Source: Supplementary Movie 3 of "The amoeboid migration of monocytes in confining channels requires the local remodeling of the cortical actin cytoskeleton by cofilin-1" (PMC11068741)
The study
The authors load THP-1 cells, a human acute monocytic leukemia line used as a model of monocytes, into narrow PDMS microchannels coated with VCAM-1 (1 µg/mL) to imitate the confines of small blood vessels. They film the cells live and test what actin and myosin regulators do in their migration.

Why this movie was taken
It is part of the basic description of how these cells behave in channels, before the knockdown experiments; no siRNA or drug is stated for this cell. One cell expresses LifeAct-EGFP, a marker of filamentous actin, shown in greyscale (brighter means more signal). There is a single panel. The channel is 3 µm high, 8 µm wide and 100 µm long; its walls are not labelled. The printed clock runs from 0 to 240 min over 49 frames, so about 5 min per frame. No scale bar is visible in the two frames supplied.

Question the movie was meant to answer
Does the cell change position in the channel over time, and what do its outline and F-actin look like at each of its two ends?

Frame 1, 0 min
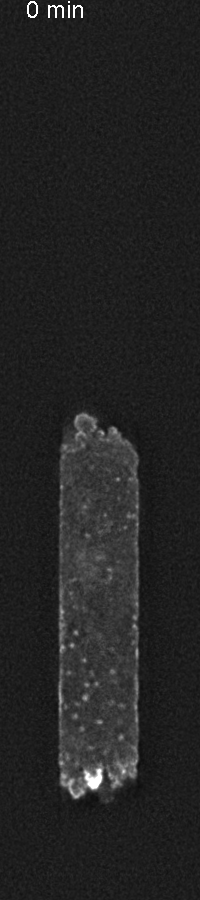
A THP-1 monocyte is squeezed into a VCAM-1-coated channel that imitates a small vessel. It presses against both side walls and is drawn out into a plug about five times longer than wide, or nearly 40 µm if it spans the full 8 µm. THP-1 cells bind VCAM-1 through the integrin VLA-4, also called α4β1 (PMC3656870). In other confined leukocytes, movement comes from actin polymerisation, myosin II contraction and grip or friction against the walls. Contraction can also raise internal pressure and push out blebs, membrane bulges that at first lack a cortex and then rebuild one. The movie tests whether this cell moves and how its two ends differ.

LifeAct shows F-actin as a thin cortex along the walls, with scattered puncta that are denser in the half nearer the brightest end. These could be small adhesive or endocytic actin structures; the marker alone cannot say. Both ends carry rounded, actin-rimmed protrusions that look like blebs, so neither shows a broad, smooth lamellipodium. One end also holds an intense F-actin clump, beside a very faint bulge. That bulge may be a young, actin-poor bleb, or a rimmed bleb lying above or below the focal plane. The cell is therefore already asymmetric in actin, but the clump could mark a contractile rear or an active front, and one frame cannot give direction.

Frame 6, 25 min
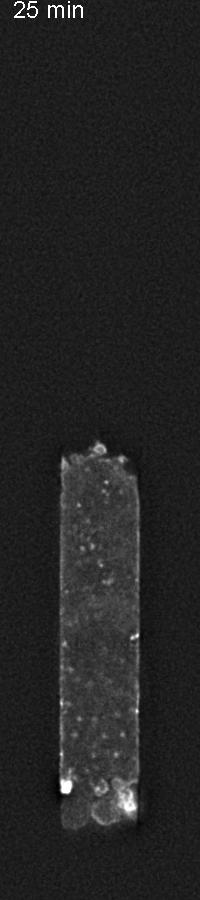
The cell keeps blebbing at both ends and holds its place for 20 min, then shifts as a whole toward the end that first held the F-actin clump. Its ends waver by up to about 2 µm at first and are back within 1 µm of their starting places at 20 min. By 25 min both ends, and the faint shading inside the cell, lie 2-3 µm nearer the clump side, with length almost unchanged. A single joint step like this could be a slip of the whole plug along the walls or a lengthwise stage movement, so it is not yet convincing migration.

Blebs are replaced from one 5-min frame to the next. The end opposite the clump pushes out a large, thinly rimmed bleb at 20 min and has only small remnants by 25 min. The clump end now carries a faint bulge beside an actin-rimmed one, which fits early and later stages of cortex rebuilding, or blebs at different depths. In other cells a bleb expands for 10-30 s and retracts over 1-2 min (PMC4632591), so whole cycles are probably missed.

The intense clump shifts to one corner, is much weaker at 20 min, then reappears at both corners. It is therefore not a stable front or rear; it may be cortex compacted as blebs retract, probably by myosin II. Pressure released at both ends, against walls gripped along the whole side, would give little net thrust.

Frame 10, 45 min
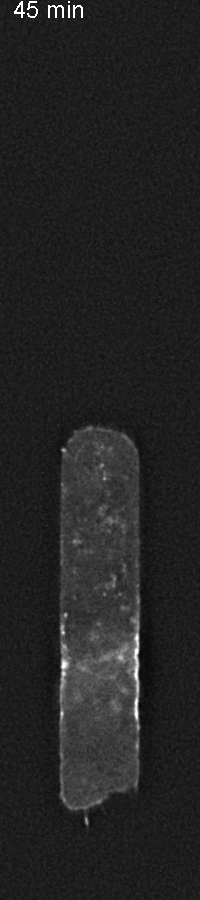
The monocyte abruptly leaves its two-ended blebbing state and takes on a smooth, polarised form. Until 40 min it stays near its 25 min position, blebs keep turning over at both ends, and the intense F-actin clump moves between corners. Within the next 5 min, the blebs and clump are gone from both ends.

The end opposite the former clump becomes a thinly rimmed dome about 1 µm beyond its earlier bleb tips. The other end withdraws about 2 µm from its bleb tips, leaving a thin strand that is probably a retraction fibre still stuck to the channel. Both ends have moved about 1.5 µm away from the clump side, so this step takes back much of the earlier shift toward it and leaves the cell close to where it began. One frame cannot establish migration.

F-actin now concentrates along both walls and in a faint band across the cell, nearer the withdrawing end. With myosin II, this could squeeze cytoplasm forward, while a better-anchored cortex suppresses blebs. An early cytokinetic ring is another possibility, but no furrow is visible. The puncta that seem to fade at 40 min need not have dissolved: in another cell of this study, filmed at two depths, puncta stand out near the channel floor and almost vanish at mid-depth.

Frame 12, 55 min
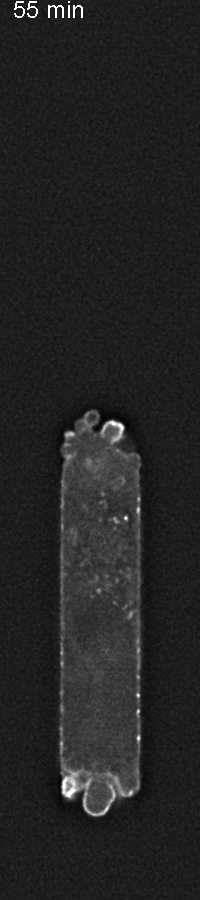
The monocyte loses the smooth, polarised form and goes back to blebbing at both ends, so the change at 45 min was a brief episode and not the start of sustained migration. By 50 min the band across the cell and the strong F-actin along the walls are gone. With no furrow following, a cytokinetic ring is now unlikely, and a short-lived contractile array fits better. The trailing strand is no longer visible, as if it had detached or retracted.

Blebs and the intense clump are back at the original clump end by 50 min. At the opposite end the dome first breaks into a low, scalloped edge about 1 µm farther out, and by 55 min small blebs crowd it. A roughly 3 µm bleb at the clump end has a complete F-actin rim, so its cortex has reassembled; a faint line across its neck may be the older cortex. The cell steps about 1 µm more away from the clump side by 50 min and gives half of it back by 55 min, so it stands almost exactly where it stood at the start. Pressure is probably again released at both ends.

Puncta spread widely at 50 min and are almost absent from the clump half at 55 min. The cell outline also looks slightly wider at 55 min, as it does at mid-depth in another cell filmed in two planes, so most of this change is probably focus and not actin turnover.

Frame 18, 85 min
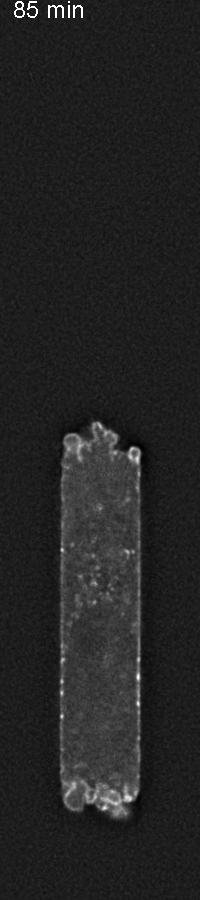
The monocyte remains in its two-ended blebbing state, and half an hour of cortical activity yields no sustained movement. The opposite end's bleb tips pull back by 1-2 µm at about 70 min, but the main body keeps nearly the same position and length, and the smooth form of 45 min does not return.

At the clump end, the intense F-actin crosses to one corner by 65 min, is back at the other by 75-80 min, and by 85 min has weakened into several crumpled rims. Angular, folded rims at 70-75 min suggest that actomyosin is gathering bleb membrane as it retracts, supporting the compacted-cortex idea, though myosin is unlabelled. A bright patch also flares at the opposite end at 75 min, so strong F-actin is not exclusive to one end.

The walls keep a thin, dotted cortex throughout. Local cortical failure and repair probably alternate along both free ends, with neither weak enough for long enough to become a stable front.

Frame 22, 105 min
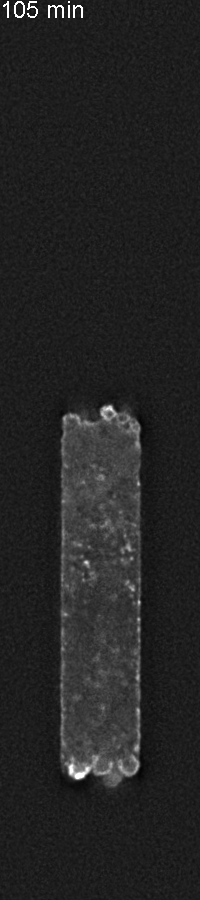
The monocyte makes another whole-body shift while still blebbing at both ends, and this one carries it clearly past its starting place. By 105 min both ends lie about 2.5-3.5 µm farther from the original clump side than at 85 min, with little change in length. The edges waver at first, and the clearest joint step comes between 100 and 105 min. Because the cell had sagged about 1 µm the other way by 85 min, its net gain since the start is only about 1.5 µm. Unlike at 45 min, no smooth front forms, so whole-cell displacement does not require that polarised shape. The side edges hold steady across the channel, but a small lengthwise stage drift cannot be excluded, and one step does not show sustained migration.

The trailing clump end now gives stronger support for cortex compaction. A large, thinly rimmed bleb at one corner at 100 min is replaced by an intense F-actin crescent at 105 min, as expected if its cortex rebuilt and contracted inward. A faint bulge still protrudes nearby, either a young bleb or one outside the focal plane, so pressure is probably still released rearward. Slightly stronger contraction there, or weaker wall grip, may have tipped the force balance forward.

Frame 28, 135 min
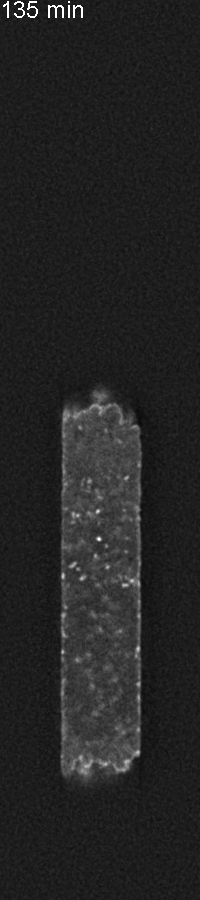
The monocyte does not follow its 105 min shift with sustained migration. It keeps the new position, the opposite end gains at most about 1 µm, and the clump end stays within its usual waver. Any forward imbalance in force was therefore brief, and both ends are blebbing again.

The clump end shows repeated cortical failure and repair. Intense F-actin clumps at 110-115 min give way to thin, crumpled rims at 120 min, reappear at 125 min and are gone by 130 min. A smooth F-actin edge then spans much of that end, with two rimmed blebs emerging near a gap in it. This fits local cortical rupture or detachment, with pressure pushing membrane through the weak spot. By 135 min only low, scalloped rims remain, probably from retraction and rebuilding.

F-actin puncta favour the middle and opposite half, while the clump half looks smooth at 130 min and is dotted throughout at 135 min. The outline narrows slightly at the same moment, so the focal plane most likely moved from mid-depth toward a channel face. The dots are then probably structures at the cell surface, and the smooth zone seen at mid-depth may hold the nucleus.

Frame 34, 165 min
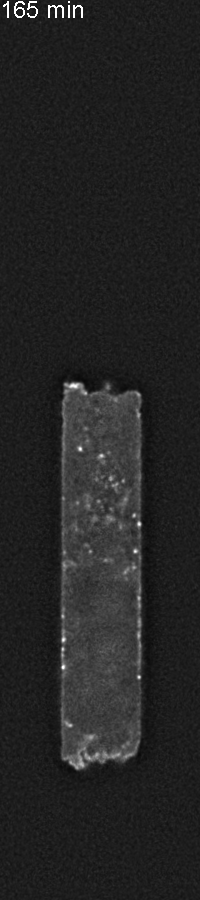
The monocyte stays in its two-ended blebbing state but creeps slightly. Both ends step about 1 µm away from the clump side between 145 and 150 min, slip back by a little over half of that by 160 min, then step about 1 µm again by 165 min. The net gain over the half hour is about 1.3 µm in the same direction as at 105 min. Each step is close to the usual waver, so this is slow, reversible drift of the cell more than migration.

Intense F-actin builds up at the clump end from 140 to 160 min. A thick-rimmed ring, about 2 µm across at 155 min, is followed by a compact clump at 160 min, as expected if a rebuilt bleb cortex contracts; by 165 min only crumpled rims remain. The opposite end also flares at 145 and 160 min, and one bright corner persists there at 165 min, so neither end owns this activity.

At 140 min the clump half is again smooth, with a curved edge marked by a line of puncta. Its return one frame after being dotted fits a change of focus, and a smooth, curved-edged zone at mid-depth strengthens the case for a nucleus there. Bright wall dots beside it from 150 min may be adhesive or cortical actin, but the marker cannot tell.

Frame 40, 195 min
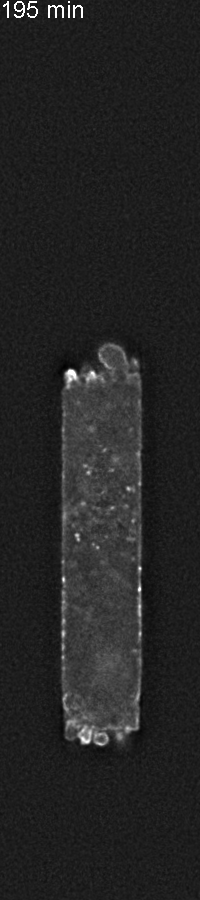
The monocyte now begins a steadier advance away from the clump side. It stays in place until 180 min, then moves forward at every frame, and by 195 min the whole cell lies about 2.5 µm farther on with its length nearly unchanged. The leading end may start slightly earlier: at 185 min part of it has pushed out 1-2 µm while the rear has gained only about 0.5 µm. That lead is within the usual waver of the edges, and from then on the two ends travel together at roughly 0.15-0.2 µm per minute. The side edges stay fixed across the channel, which argues against a loose stage, but lengthwise drift is not directly controlled here.

The cell advances without a smooth front. A rimmed bleb nearly 3 µm wide extends at the leading end at 195 min, beside strong F-actin at the corner. At the rear, dense clumps at 170 and 180 min give way to small, closed rings, so cortex is still being rebuilt there. A rear that contracts or loosens its grip while the front blebs hold could move the plug as a unit, but myosin and adhesion are unlabelled.

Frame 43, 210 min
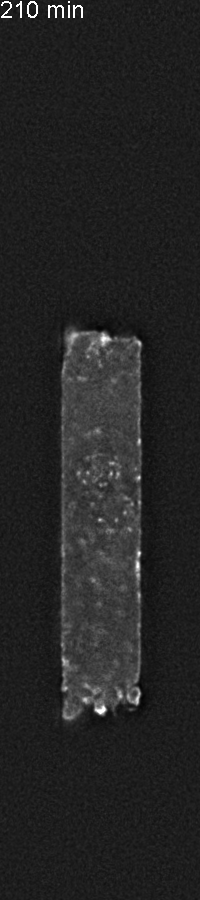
The monocyte keeps advancing away from the original clump side, its longest run so far. Front and rear both move in every 5-min interval and each gains about 3 µm in 15 min, near 0.2 µm per minute, with little change in length. The leading body edge gains slightly more on the side where the rimmed bleb stood, so that bleb was probably stabilised and filled with cytoplasm. The cell therefore travels as one plug and does not stretch and then recoil.

The rear changes form during the run. It rounds into a nearly continuous F-actin rim, with its corners drawn off the walls at 200-205 min. Cortical contraction and reduced wall grip would explain this, though neither is labelled. In a faster THP-1 cell of the same study, the rear keeps a similar rounded actin rim as it travels, so this cell may briefly adopt part of the migrating form. By 210 min rear blebs and an intense F-actin clump return, while the front is flatter and nearly bleb-free, so the ends now differ more.

Mottled actin covers the smooth rear zone from 205 min as the outline narrows slightly. This fits a focal plane nearer a channel face and leaves the nuclear reading open.

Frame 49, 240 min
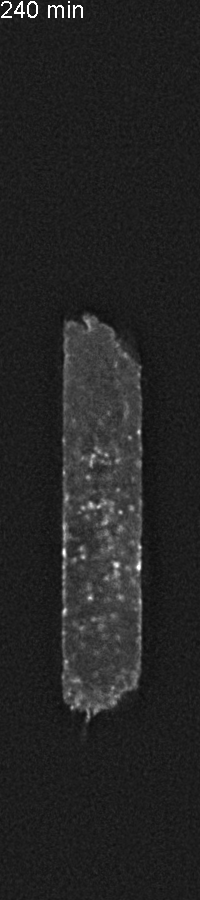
The monocyte stops its advance and keeps most of the ground it gained. It moves about 1 µm more by 220 min, slips back nearly 2 µm by 230 min and recovers half of that by 240 min. The leading end pushes about 4 µm forward along one wall by 220 min, rounds into a thinly rimmed dome at 225 min and falls back by 230 min. With the dome, F-actin thickens along one side wall, which recalls the smooth state of 45 min, although small rear blebs remain. By 240 min the other side of the front lies about 1.5 µm ahead, while the formerly extended corner has withdrawn. Both ends are then ragged, with few rounded blebs.

The rear rounds and draws its corners off the walls at 215-220 min, much as before, but then settles back about 1 µm. A rounded rear alone is therefore not enough; the front probably must also hold its extension. A rear corner bleb at 230 min is replaced by a compact F-actin clump at 235 min, again fitting cortex compaction. The thin strand at 240 min may be a retraction fibre.

Puncta crowd the former smooth zone at 230 and 240 min, most likely because the focal plane lies near a channel face. Overall, the cell has moved about 9 µm in four hours. About 6 µm of this came in one run between 180 and 215 min, without a lasting smooth front.

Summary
The monocyte fills its VCAM-1-coated channel as a plug nearly 40 µm long, with a thin F-actin cortex along both walls and blebs at its free ends. Blebs come and go within single 5-min intervals. Several gain a LifeAct rim and are followed by a compact F-actin clump, as expected if cortex rebuilds and then contracts. For about 100 min this yields no net displacement: the cell shifts 2-3 µm toward the original clump end at 20-25 min and shifts back at 40-50 min. At 45 min it briefly turns smooth and polarised, but it is blebbing again by 55 min.

It then creeps away from the clump end, passing its starting place by 105 min and gaining about 3.5 µm by 180 min. Between 180 and 215 min it makes one run of nearly 6 µm, both ends moving together. The run then stalls; a front extension at 220 min falls back by 230 min. Probably actomyosin contraction, wall grip and front stabilisation together decide whether a shift holds, but only F-actin is labelled.

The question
The cell changes position only slightly, by about 9 µm in four hours, a quarter of its length (frames at 0, 105, 180, 215 and 240 min). The authors list it as non-motile. Their motile LifeAct cell, in the same kind of channel, moves its rear about 20 µm in 80 min. This cell is better described as an intermittent creeper than as a migrating cell. Its fastest run, about 10 µm per hour, approaches the motile cell's roughly 15 µm per hour but lasts only 35 min. The channel ends are out of view, so lengthwise stage drift is not directly controlled. It is unlikely to explain the run, because the side edges shift by only about 0.3 µm in four hours and the channel outlet in the motile cell's movie stays fixed to about 0.2 µm.

Both ends are usually irregular and blebbing, with thin F-actin rims, faint bulges and intense clumps (0, 55, 105 and 195 min). Clumps are commoner at the trailing end but also appear at the leading one. No smooth front persists.

The movie answers the question clearly for this cell. It does not establish what drives the movement, or whether other cells behave alike.

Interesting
First, the cell can polarise and then revert. At 45 min blebs vanished, one end formed a dome, and F-actin gathered along the walls and in a faint band. A weaker version, with a dome and one bright wall, returns at 225 min. This could be a transient contractile array. The event is clear, its cause unknown. Faster imaging of myosin light chain with LifeAct, with and without ROCK inhibition, would test it.

Second, a run may need a rounded rear and a stable front together. The rear rounded off the walls at 200-205 min during the run, much like the rear of the motile cell, but did the same at 215-220 min and settled back as the front retreated. Confidence is moderate, from two episodes. Labelled integrin or traction-sensitive channels, with VCAM-1 density varied, could test it.

Third, the F-actin puncta that appear and vanish in the rear half mostly report focus. They appear whenever the cell outline looks narrower, and in a cofilin-1 siRNA cell of this study filmed at two depths, the ventral plane likewise shows more puncta and a narrower outline. They are therefore probably surface structures, adhesive or endocytic, and the smooth, curved-edged zone seen at mid-depth may be the nucleus. The same pair of planes shows blebs that are faint at mid-depth but sharply rimmed ventrally, so a faint bulge need not lack actin. Confidence in the focus effect is high, in the identities low. Z-stacks with vinculin, clathrin and nuclear labels would distinguish these.

